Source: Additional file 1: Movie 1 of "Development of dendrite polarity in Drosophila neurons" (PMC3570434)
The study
The authors film dendritic arborization neurons, sensory neurons lying just under the body surface, in living Drosophila embryos and larvae, and ask how microtubules are oriented in dendrites at successive stages of outgrowth.

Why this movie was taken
It is the example for stage 1, the earliest stage, when dendrites are linear processes extending from the cell body. EB1-GFP is expressed with 1407-Gal4 in a dechorionated embryo under halocarbon oil. EB1-GFP (grey, single channel) labels the tips of growing, not shrinking, microtubules, which appear as moving bright spots called comets. A comet moving away from the cell body means a plus-end-out microtubule; one moving towards it means minus-end-out. Single confocal panel. Cell bodies (labelled CB) are near the bottom and dendrites extend dorsally, up the frame. Stars added by the authors mark example comets. The printed clock runs from 0 to 238 s over 120 frames, about 2 s apart. No scale bar is visible in the frames supplied.

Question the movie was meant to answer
In which direction or directions do EB1-GFP comets move in dendrites at this stage?

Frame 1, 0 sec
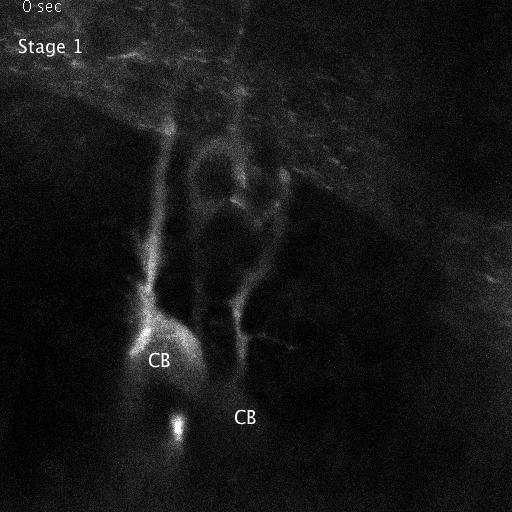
Two embryonic dendritic arborization neurons are at the earliest stage of building dendrites, each sending a process dorsally from its cell body. These processes are still essentially linear; the neuron with the deeper, fainter cell body also carries one very thin side process near its base, perhaps a filopodium or nascent branch.

Microtubules inside support the growing dendrite and serve as tracks for motors: kinesins mostly walk toward plus ends, dynein toward minus ends, so polarity determines which motor carries cargo outward. EB1 binds the freshly polymerized cap of a growing plus end and leaves as that lattice matures, so each comet's heading reports the orientation of its microtubule. In mature Drosophila dendrites, other work finds mostly minus-end-out microtubules, whereas axons are plus-end-out. The experiment asks whether young dendrites already have that arrangement or begin with another, such as mixed polarity.

For now, EB1-GFP fills the cytoplasm of the brighter cell body and both dendrites, with much of it probably unbound, so individual growing ends are hard to pick out there. Short streaks in the tissue around the dorsal ends of the dendrites are probably comets in neighbouring, perhaps epidermal, cells. A single frame cannot reveal direction, so dendritic polarity remains open.

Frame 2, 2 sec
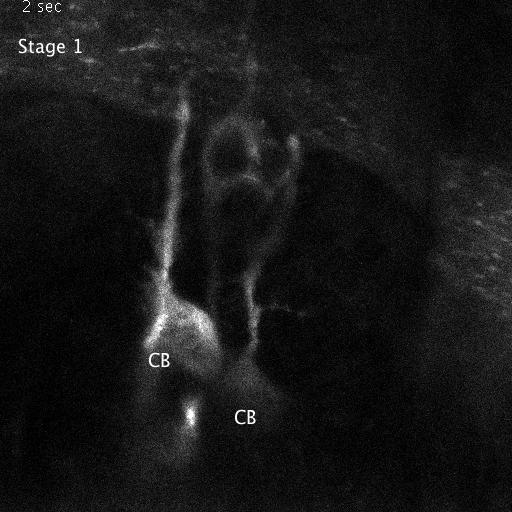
The embryo's body wall moves over these two seconds, carrying the neurons with it, while the dendrites show no clear growth. Both cell bodies, their dendrites and the thin side process shift together dorsally, but the neuron with the fainter cell body moves about twice as far as its neighbour. That uneven shift suggests the tissue is flexing or rolling, perhaps from a muscle twitch, rather than simple stage drift. The focal plane also changes, so the fainter cell body now shows as a soma tapering into its dendrite, which is not new EB1-GFP.

In the brighter neuron, EB1-GFP remains strongest along two margins of the soma that converge at the dendrite base, around a dimmer interior that is probably the nucleus.

In other fly neurons, comets advance only a few tenths of a micrometre in two seconds, so heading must be judged relative to the moving dendrite. No dendritic comet can be followed here, and polarity remains open.

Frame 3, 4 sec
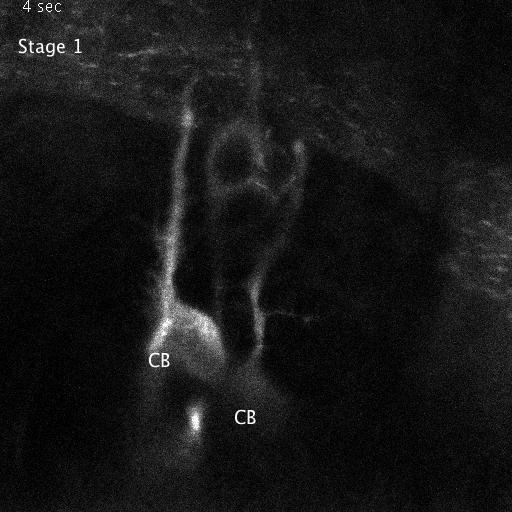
The body wall now swings back ventrally, partly reversing the previous displacement. Both somata, both dendrites and the thin side process move by similar amounts, so the neurons are being carried passively, with little of the earlier unevenness. This back-and-forth would fit a small muscle twitch relaxing, although a shift of the whole embryo could look the same.

The dendrites neither lengthen nor retract measurably. The side process keeps its length and its slightly swollen end, which argues against it being noise and leaves a filopodium or young branch as likely readings.

In the brighter neuron, the EB1-GFP-rich spot near the distal end of the dendrite travels with the shaft to within the uncertainty of the tissue motion, so it may be a thickening or local pool of EB1 rather than a comet. The EB1-rich soma margins also persist. No growing microtubule end can yet be assigned a heading in either dendrite.

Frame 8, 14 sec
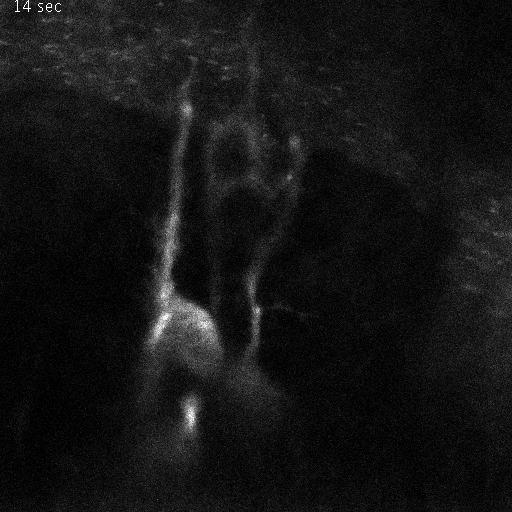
The dendrites are largely holding their form while small body-wall movements carry both neurons. In the brighter neuron, the distal EB1-rich spot still rides with the shaft after ten seconds, which strengthens the reading of a varicosity, branch site or EB1 pool. Midway along the same dendrite, a faint EB1 streak creeps toward the soma from about 6 s to 14 s while the shaft around it does not follow. It may be the first growing microtubule end, but it barely stands out from the background, so its heading is tentative.

In the fainter neuron, a compact EB1 spot becomes distinct in the last few seconds where a ring-shaped outline touches the distal dendrite. The ring is probably the cytoplasm of a neighbouring cell around its dark nucleus, so the spot could belong to either cell; it barely moves relative to the tissue, so it gives no heading. Another spot lingers at the base of the side process, perhaps a thickened junction or a stalled microtubule end.

Outside the neurons, individual EB1 streaks disappear and others appear, consistent with microtubule turnover but also affected by focus. Dendritic polarity remains open.

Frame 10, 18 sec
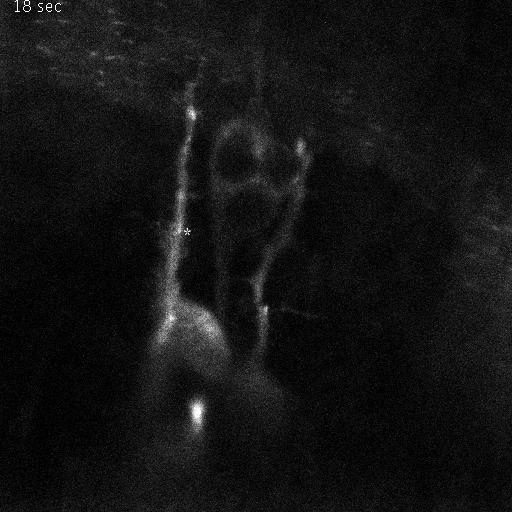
The brighter neuron now shows its first convincing growing microtubule end within the dendrite shaft: a small EB1 spot, starred by the authors, about midway between the soma and the stationary distal spot. It continues the faint streak that had been creeping inward since about 6 s, and between 14 and 18 s it shifts toward the soma more than the distal spot or soma margin does, which points to a minus-end-out microtubule. The EB1 background is uneven, so one comet is still thin evidence. From 16 s a second EB1 spot appears farther out in the same dendrite and also starts inward, but two seconds are too short to judge it.

In the fainter neuron, the earlier spot beside the ring-shaped cell outline largely fades after moving little relative to the dendrite. Its microtubule may have stopped growing and lost EB1, but a focus change could also explain this. The spot at the side-process base persists, favouring a stable junction or EB1 pool over an advancing comet. Neither dendrite measurably lengthens; continuing body-wall movement accounts for most of the displacement.

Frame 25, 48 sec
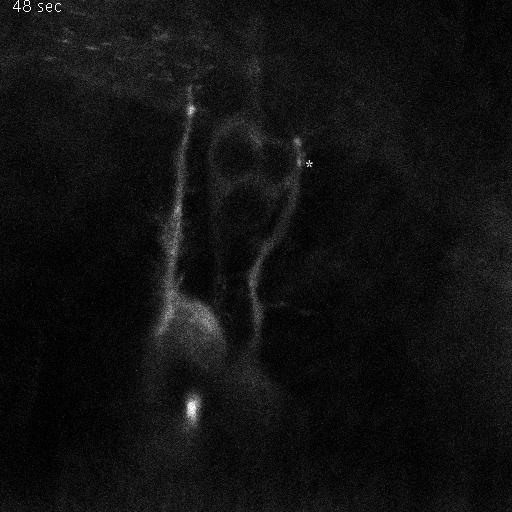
Microtubules are growing toward the soma in both neurons. In the brighter one, the comet starred at 18 s keeps going inward, slowing after 24 s and still starred at 30 s, before it blends into the EB1-rich proximal shaft. A second, unstarred comet follows the same path farther out from 16 s to about 34 s. Both somata stay almost still meanwhile, so tissue movement cannot explain either run, and the minus-end-out reading for these microtubules becomes stronger.

In the fainter neuron, microtubules grow back from near the distal end of the dendrite. An EB1 spot separates on the soma side of the end at about 22 s and runs inward until about 32 s. Another leaves the same region from about 36 s, is starred by 46 s and stands clearly apart at 48 s, also heading inward.

The spot at the side-process base fades within ten seconds, so it was more likely a transient EB1 accumulation than the stable junction I favoured. The side process persists, with EB1 signal flickering along it, and neither main dendrite clearly lengthens. No outward-moving comet is evident yet, but mixed polarity remains possible.

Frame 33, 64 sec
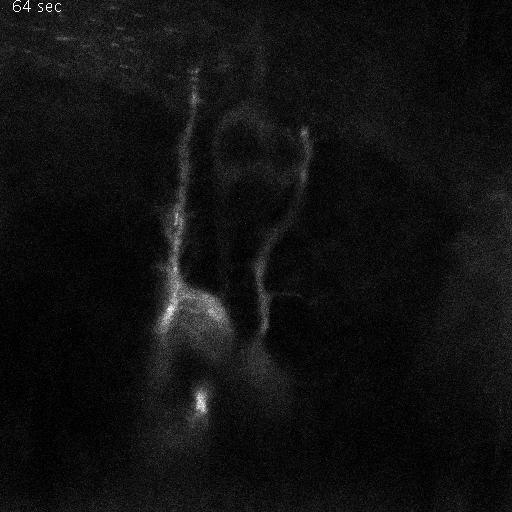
Both neurons now show microtubules growing toward the soma, which strengthens the minus-end-out reading. In the fainter neuron, the comet starred since 46 s pulls away from the dendrite's distal end and is starred until 60 s, even though that end drifts slightly dorsally, so tissue motion cannot explain its heading; a fainter streak continues inward to 64 s. In the brighter neuron, a comet visible from 48 s and starred from 52 to 58 s moves toward the soma while the distal spot stays almost still. A streak in the same region at 64 s is probably the same growing end.

An unstarred spot near the base of the fainter dendrite also slides toward its soma from about 50 to 64 s at a similar pace, probably another inward comet.

After 58 s the body wall carries both neurons dorsally. Soma margins brighten and the distal spot dims, probably with focus. An EB1 edge at the base of the brighter dendrite seems to creep outward over 52-64 s, but it brightens as focus shifts, so I give it no heading. No outward comet is clear, but a few inward ones do not exclude a plus-end-out minority.

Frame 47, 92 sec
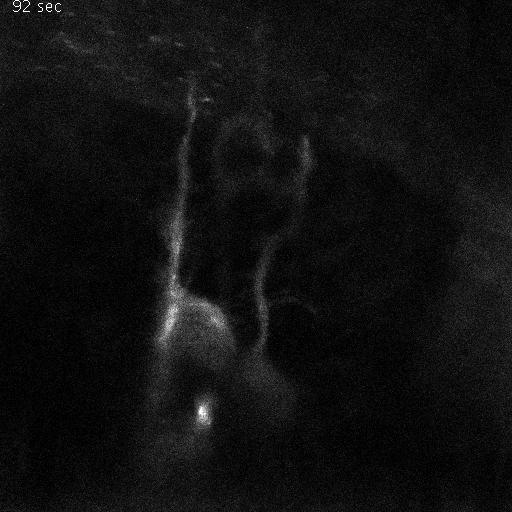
Microtubules in both neurons keep growing toward the soma. In the brighter one, the streak seen at 64 s is a starred spot at 66 and 68 s, farther inward by more than the soma's own slight ventral drift, which supports treating it as the comet marked earlier. By 74 s it can no longer be separated clearly from the EB1-rich proximal shaft, so growth may have stopped or background EB1 may be hiding it. In the fainter neuron, the comet that left the distal end continues inward, dimmer and unstarred, to about 80 s, and the one near the dendrite base reaches the soma by about 72 s. Each therefore covers a long stretch at a fairly steady pace, as a single growing plus end would.

Discrete EB1 spots appear along the brighter soma's margin at 88 s and near its dendrite base at 92 s, probably growing ends, but their headings are unresolved.

The body wall drifts back ventrally, carrying both neurons, so the lower dendrite ends are not retraction. The side process curves more and may reach slightly farther, as a flexible filopodium would. No outward comet is evident, though dim or out-of-focus ones could be missed.

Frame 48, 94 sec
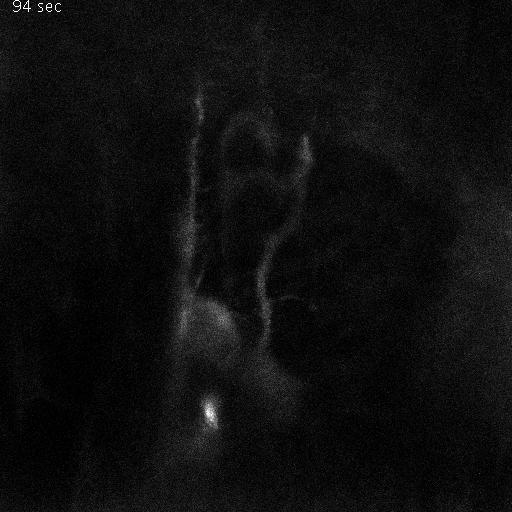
The body wall jerks again, moving the two neurons unevenly: the brighter neuron's soma and whole dendrite slide sideways toward their neighbour, while the fainter neuron barely shifts. A muscle twitch bending the tissue locally would explain this better than drift of the whole embryo, which should carry both cells equally.

The optical section probably now lies deeper. The EB1 streaks around the dorsal ends of the dendrites vanish together, so their loss and the dimming of the brighter soma margins should not be read as microtubules halting or EB1 unbinding en masse.

A short, thin projection now stands out beside the base of the brighter dendrite, on the side facing the other neuron. The same projection was visible at about 30-56 s and more faintly at 88-92 s, so it is a lasting structure, probably a filopodium, coming back into focus rather than new growth. The EB1 spot near that dendrite's base can no longer be separated, leaving its heading unresolved. This step adds no polarity evidence.

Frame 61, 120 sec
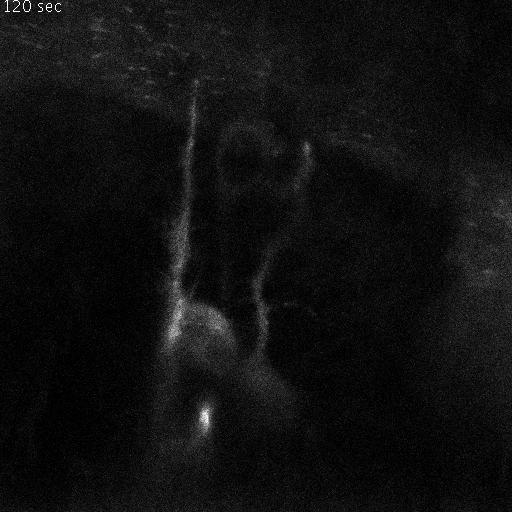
The body wall carries the two neurons through the optical section and back, so much of the change is depth rather than microtubule behaviour. By 98–102 s the brighter neuron nearly disappears while its neighbour's dendrite stays sharp. By 108–116 s its EB1-rich soma margins and dendrite return, followed by the streaks in the overlying tissue. That recovery supports the earlier reading that the streaks left focus rather than stopping growth en masse.

Once the brighter dendrite is sharp again, a dim EB1 streak in its distal part lies progressively closer to the soma from about 104 s to 120 s, while the dendrite's dorsal end keeps its place. It is probably another microtubule growing inward, slowly, although a shaft tilting through the section could add to the movement.

At the deepest point, the fainter dendrite shows one or two very thin processes reaching toward the other soma, probably filopodia that were there already. Its known side process keeps its length. The projection beside the brighter dendrite's base persists, and a compact EB1 spot in it at 102 s may be a growing end, but I cannot follow it. Another spot, below the side-process junction at 116 s, is also too brief to give a heading. The inward bias gains modest support.

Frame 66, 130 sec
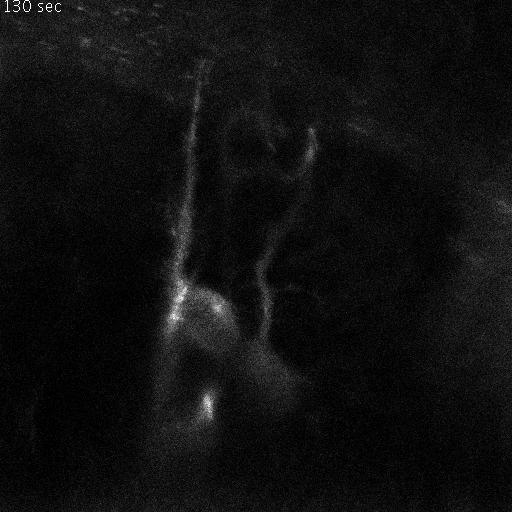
A microtubule in the distal half of the brighter dendrite probably keeps growing toward the soma: the dim EB1 streak followed since about 104 s moves farther inward from 120 to 130 s, while the dendrite's dorsal segment keeps its place as the body wall carries both neurons dorsally. Its pace is slower than that of the earlier starred comets, but the heading is the same, so it adds to the minus-end-out evidence.

In the soma, by contrast, EB1 gathers at fixed points. A compact spot on the margin facing the other neuron sharpens by 122 s, and a short streak lies across the opposite margin, clearest at 126–128 s. Both keep their places relative to the cell. Comets running in this plane should have moved visibly in eight seconds, so these may be EB1 pools, clustered or stalled ends, or microtubules growing along the optical axis. This weakens my reading of similar margin spots at 88 s as probable growing ends.

A small spot beside the middle of the brighter dendrite stays close to the shaft from 126 to 130 s, perhaps a filopodium seen end-on. That dendrite's dorsal end looks forked at 130 s, but focus may be revealing an existing branch. The dendrites show no clear lengthening.

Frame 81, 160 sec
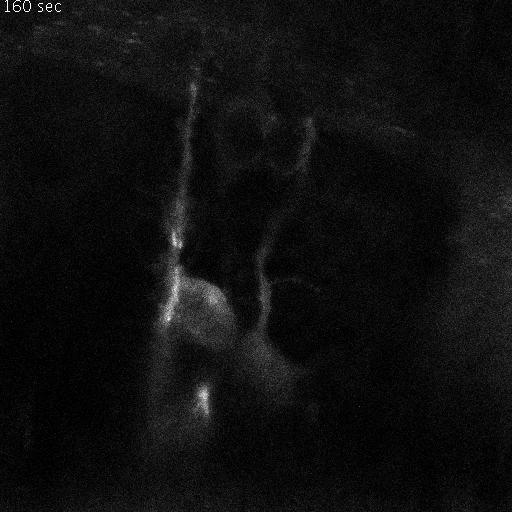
Microtubules in the brighter neuron's dendrite now grow in both directions. From 136 to about 144 s an EB1 streak in the proximal dendrite moves away from the soma while the soma barely shifts, the first clear sign here of a plus-end-out microtubule. In larval neurons of this class, plus ends that reach a dendrite do not readily enter it (PMC7394546), so outward growth near the base would fit a polarity that is not yet settled.

Inward growth continues too. The dim distal comet keeps approaching until about 146 s. A separate EB1 spot appears in the proximal half at 144 s and lies closer to the soma at 150, 156 and 160 s. Its advance almost stalls at 148–154 s, where the outward streak had just arrived, so signals from two microtubules may overlap there. By 160 s it is a two-part streak, perhaps two ends growing close together.

In the fainter neuron, spots near the side-process base at 140 s and beside the ring-shaped cell outline at 144–150 s are too brief to give headings. The soma-margin EB1 pool persists but becomes more diffuse. The fork at the brighter dendrite's end is no longer distinct, so it remains unconfirmed.

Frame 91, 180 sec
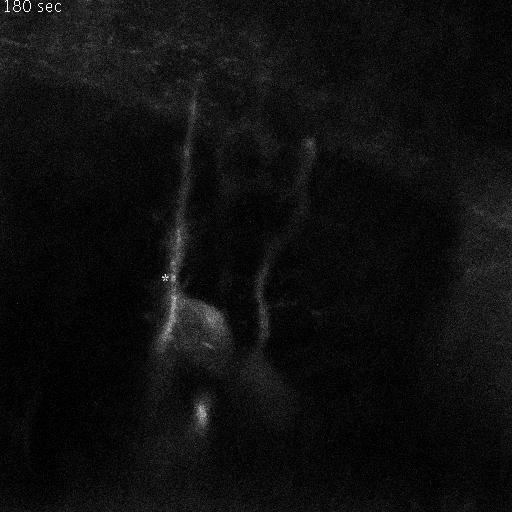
Microtubule growth in both directions continues in the brighter neuron's dendrite. The inward EB1 streak closes on the soma through 164 and 166 s faster than the soma itself moves, then becomes hard to separate from the EB1-rich dendrite base, which supports reading the 144–160 s comet as minus-end-out. At 168 s another EB1 streak lies farther out, and by 174 s it has moved away from the soma, beyond what the tissue does, so it is probably a second plus-end-out microtubule; after that it blurs into the shaft. A starred comet sits just above the soma at 180 s, too new to have a heading.

A short EB1 streak also appears within the soma at 172–174 s, probably a microtubule growing or paused beside or over the nucleus; it stays roughly fixed relative to the cell through 180 s. A thin process with an EB1-rich spot is now clear on the soma's far side, away from the fainter neuron. It is not the earlier projection at the dendrite base, and is probably another filopodium. After 176 s the body wall shifts ventrally and defocuses both somata, so their dimming is not EB1 loss. The fainter dendrite yields no traceable comet.

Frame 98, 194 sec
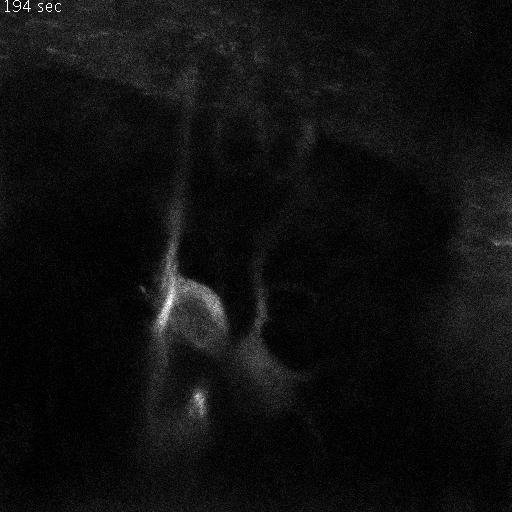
A microtubule in the brighter neuron grows away from the soma again, now marked by the authors, which strengthens the evidence for plus-end-out microtubules. The comet starred just above the soma at 180 s advances dorsally and is still starred at 186 s, moving about twice as far as the soma and the streak inside it. A spot still farther out at 188 s is probably the same end; by 190–194 s it blends into the blurring shaft. With the earlier inward and outward runs, one dendrite seems to contain both orientations, so kinesin and dynein could each find outward tracks, although each outward run is short and lies in the proximal half.

The soma streak stays nearly fixed relative to the cell, then fades by 194 s, from focus or lost EB1. The section shifts meanwhile: distal dendrites blur while the EB1-rich cytoplasm around the probable nucleus and the thin process on the soma's far side sharpen, so these are not new EB1 accumulation or outgrowth. The fainter dendrite adds no traceable comet.

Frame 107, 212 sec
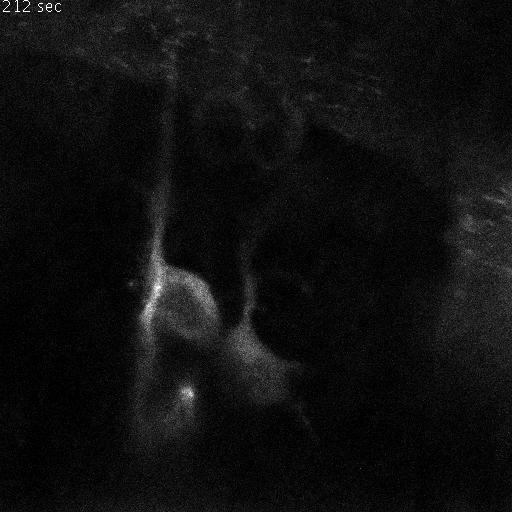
Neither dendrite yields a growing microtubule end that I can follow here, so the polarity evidence stays at several inward runs in both neurons and about three short outward runs in the brighter one. EB1 along the soma margin leading into that neuron's dendrite becomes patchier, with a brighter point near the dendrite base by 212 s. This could be a comet or local EB1 accumulation, but it is too brief to give a heading.

The neurons stay nearly still until about 210 s, then the body wall carries both dorsally and sideways together within two seconds, with no clear dendrite growth. The distal dendrites and the ring-shaped outlines of neighbouring cells sharpen around 200–208 s and soften again, while the process on the brighter soma's far side fades and returns as a spot, so focus explains these changes better than EB1 loss or filopodial retraction.

A thin process leaving the fainter soma ventrally is clearer at 212 s. It was faintly present earlier and may be its axon, since sensory axons run toward the ventral nerve cord.

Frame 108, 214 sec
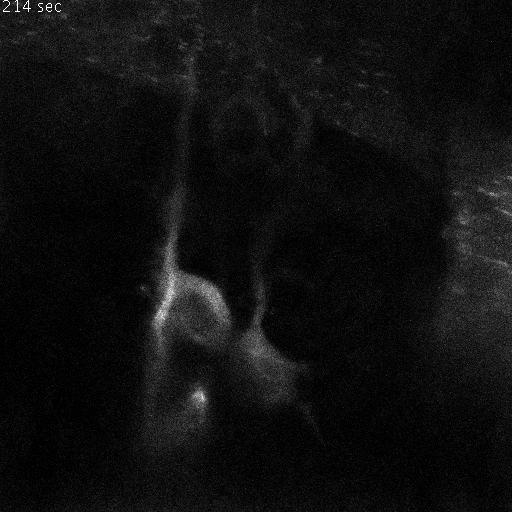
The body wall bends back, carrying both neurons sideways and slightly ventrally and partly reversing the sideways and dorsal movement of the previous two seconds. The brighter dendrite and the tissue at its dorsal end shift somewhat farther than that neuron's soma, so the cell tilts, while the EB1-streaked tissue beyond the fainter neuron moves slightly the opposite way. Opposing movements within one field rule out simple drift of the whole embryo and fit local squeezing, probably by a muscle twitch. The dendrites show no measurable growth.

In the brighter neuron, the EB1 point near the dendrite base at 212 s fades roughly in place relative to the soma, and EB1 now looks strongest lower on the same margin, where a pool was already present. This favours a brief accumulation or a stalled end over a travelling comet, although focus may contribute. The thin ventral process of the fainter soma moves with its cell and stays visible, supporting a real process, possibly the axon. Polarity gains no new evidence.

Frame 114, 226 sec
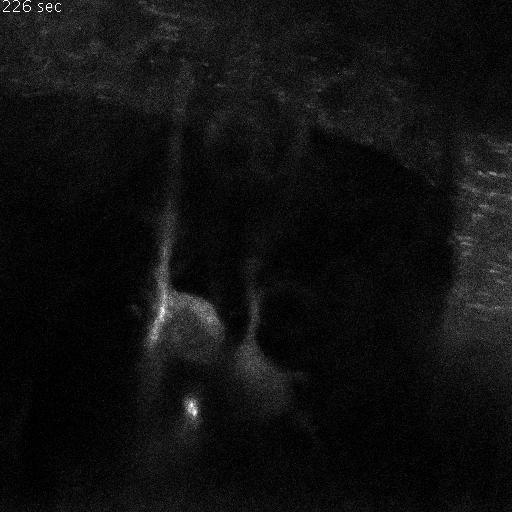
Neither dendrite yields a comet that can be followed over these twelve seconds, so the polarity evidence still rests on several inward runs and about three short outward runs in the brighter neuron. There, a tiny EB1 spot appears where the soma meets the dendrite at 218 s. It stays almost fixed relative to the cell until 222 s, then fades. A freely growing end in this plane should have moved noticeably, so it is probably a stalled end, a brief EB1 cluster, or a microtubule growing through the section.

The neurons barely move until 222 s. By 224 s both are carried slightly dorsally and edge toward opposite sides, and between 224 and 226 s the body wall jerks ventrally. The brighter neuron and the tissue beyond its dendrite travel farther than the fainter neuron, suggesting local compression, probably by a muscle twitch. EB1 streaks in neighbouring tissue are plentiful at 222 s, much sparser at 224 s and back at 226 s, too abruptly for a collective change in microtubule growth, so depth is the likelier cause. The fainter dendrite's shortened appearance and the dimmer ventral process probably also reflect focus rather than retraction.

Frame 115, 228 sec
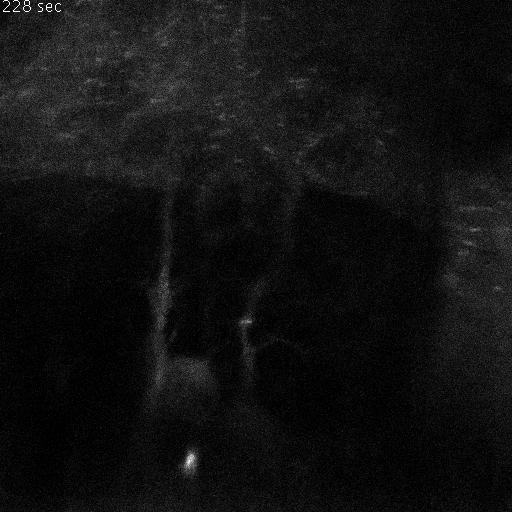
The body wall contracts further, carrying both neurons ventrally nearly three times as far as the brighter neuron moved in the preceding two seconds. The tissue margin above the brighter dendrite travels farther than its soma, while the streaked tissue beyond the fainter neuron moves less. That gradient supports local compression, probably by a muscle twitch, and makes the shortened-looking brighter dendrite a sign of squeezing and depth rather than retraction.

The optical section also shifts. The brighter soma's EB1-rich margins fade with the fainter soma, while the fainter dendrite's farther stretch and side process reappear. Their return supports my reading that the apparent shortening at 226 s was focus.

In the fainter neuron, a compact EB1 spot now stands out in the dendrite just beyond the side-process junction. It may be a growing microtubule end, but a local EB1 pool or a process crossing the plane is also possible; a single appearance amid this movement gives no heading. Polarity gains no new evidence.

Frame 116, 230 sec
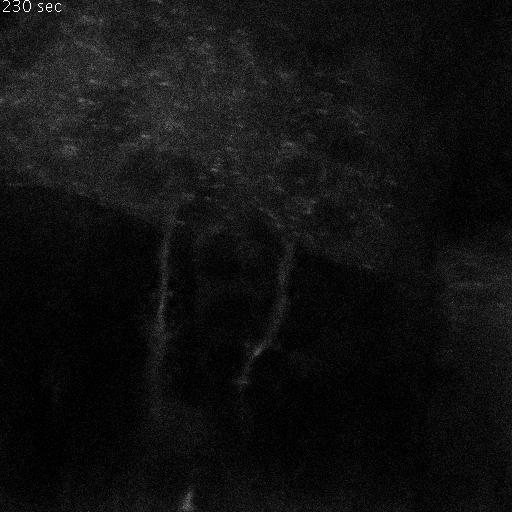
The body wall keeps contracting, but the strongest movement has passed to the fainter neuron's side. There the tissue margin and the dendrite travel farther ventrally than the brighter neuron does, while the margin on the brighter neuron's far side barely moves. At 228 s the tissue beyond the fainter neuron lagged, so the deformation is now more a tilting or shearing of the wall than a squeeze along the dendrites, probably as muscle shortening spreads or shifts.

The EB1 spot in the fainter dendrite travels ventrally with its shaft and stays at nearly the same distance from the bend just dorsal to it. That weakens my comet reading and favours a local EB1 pool or a crossing process, although a slowly growing end cannot be excluded. A brighter stretch at the bend is too brief to interpret.

More of this dendrite's distal shaft is visible while both somata and the side process fade, which fits a depth change rather than growth or retraction. Polarity gains no new evidence.

